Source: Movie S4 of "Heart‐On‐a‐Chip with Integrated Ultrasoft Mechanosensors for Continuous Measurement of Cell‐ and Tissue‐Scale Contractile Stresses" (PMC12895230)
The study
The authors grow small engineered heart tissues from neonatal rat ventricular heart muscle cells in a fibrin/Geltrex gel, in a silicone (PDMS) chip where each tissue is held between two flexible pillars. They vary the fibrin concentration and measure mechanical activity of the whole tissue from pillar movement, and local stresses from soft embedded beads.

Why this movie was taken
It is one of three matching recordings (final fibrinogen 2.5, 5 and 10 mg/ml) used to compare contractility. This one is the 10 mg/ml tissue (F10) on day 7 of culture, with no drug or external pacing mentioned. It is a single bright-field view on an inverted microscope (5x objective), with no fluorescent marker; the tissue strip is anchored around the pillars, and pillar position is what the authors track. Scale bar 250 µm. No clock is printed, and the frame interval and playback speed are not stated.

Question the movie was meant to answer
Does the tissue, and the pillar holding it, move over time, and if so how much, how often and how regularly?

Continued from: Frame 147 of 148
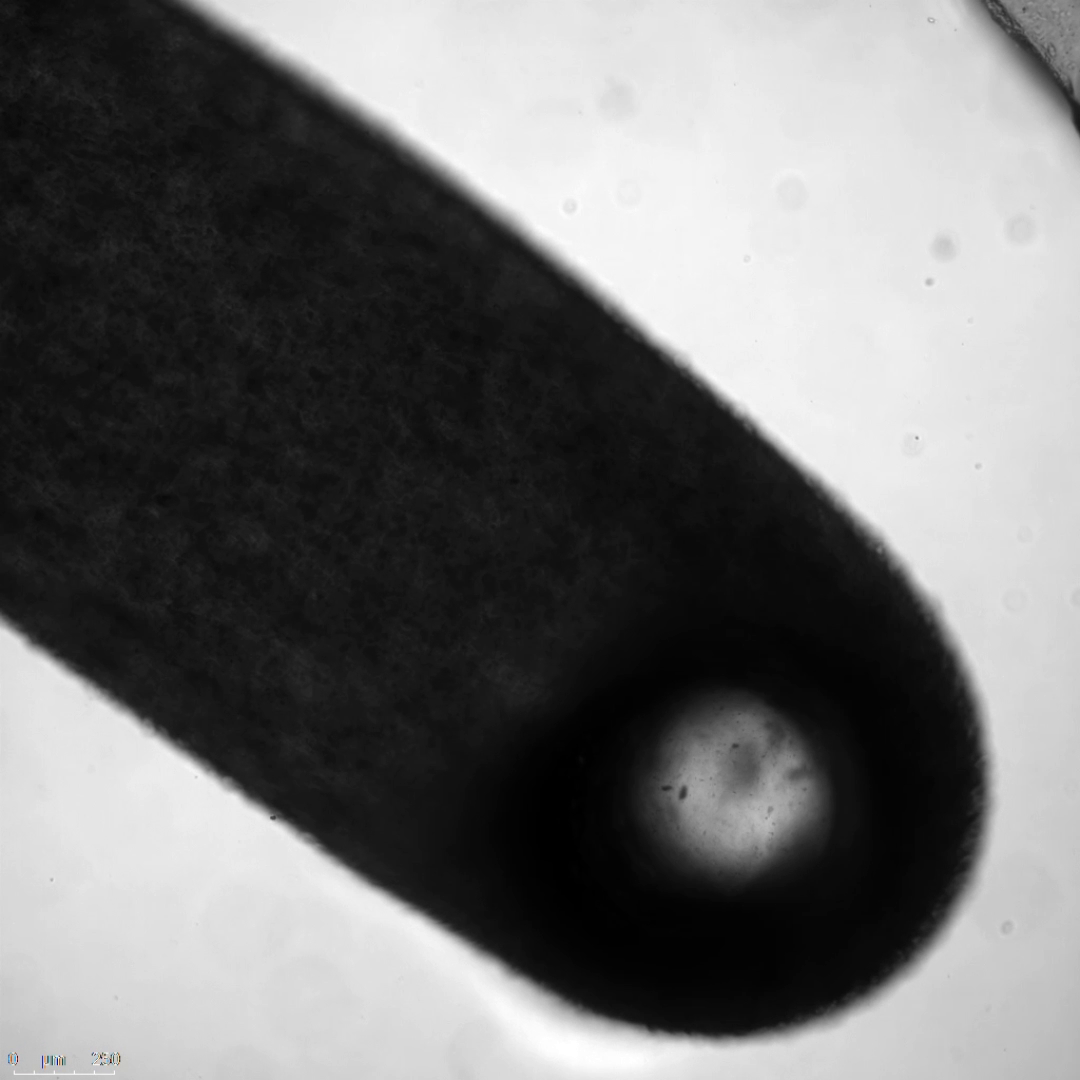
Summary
In this engineered strip, excitation spreading between coupled heart muscle cells should release calcium, let myosin pull on actin and shorten the tissue; the bent pillar then re-stretches it as calcium is cleared. Only the mechanical output is visible. The recording opens in what looks like the tail of an earlier, unseen relaxation: the pillar creeps about 5 µm outward before frame 13. The tissue then makes four coordinated twitches, starting near frames 14, 27, 49 and 72 and peaking near 19, 31, 54 and 77. All four reach the same pillar position within 1-2 µm, about 35 µm from rest. The second begins before the first has fully relaxed, so it moves the pillar only about 30 µm. Each return slows into a tail after about five frames, probably from fading recoil, residual cross-bridge tension and drag in the dense fibrin. No further beat follows; the pillar is back at its earlier rest position by about frame 91 and then nearly still.

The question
Yes, the tissue and pillar move together. The chip wall stays fixed during all four beats, so this is not stage drift. Onsets were about 12-13, 22 and 23 frames apart, followed by about 76 frames without a beat. Extending the opening creep backward with the shape of the later relaxations places an unseen beat about 24 frames before the first visible one. If so, the tissue kept a near-constant interval of 22-24 frames, broken by one early beat, and then stopped. Frames 14-19, 27-31, 49-54 and 72-76 show the pulls; frames 91-147 show the pause.

The movie answers clearly whether and how far the pillar moves, but only partly how often and how regularly. Without a frame interval there is no rate, and one burst cannot define a rhythm. In the matching 2.5 and 5 mg/ml recordings the tissues beat steadily, about every 12 frames, without a pause. Their playback speeds may differ and each is a single tissue, so this contrast cannot establish a fibrin effect.

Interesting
First, beating ended in a long pause although the last beat was as strong as the others. Pacemaking cells may have fallen silent, or impulses may have failed to spread. Bursts separated by inactive periods are typical of other neonatal rat heart tissues in fibrin (PMC4160570), and the paper's calcium recording of a 10 mg/ml tissue also shows uneven intervals, from about 8 to 41 frames. I am confident of the pause but not the cause. Longer recordings with voltage or calcium dyes, plus pacing during the pause, would separate these.

Second, the early beat reached the same peak position as beats after a long rest. Peak tension was therefore probably similar, with no sign that calcium release had failed to recover, although leftover tension could have made up for a smaller release. Confidence is moderate. Paired pacing at varied intervals, with calcium imaging, would test this.

Third, in every beat the body of the strip moved toward mid-strip and returned two or three frames ahead of the pillar, lying close to rest while the pillar was still at least half pulled. Tissue beside the pillar may contract and relax later, as if excitation arrived from farther along the strip, or the pillar's recoil may lag because of viscous drag. Out-of-plane motion could also contribute, and the other half of the strip is out of view, so confidence in the cause is low. Imaging the whole strip with calcium and local strain would help.

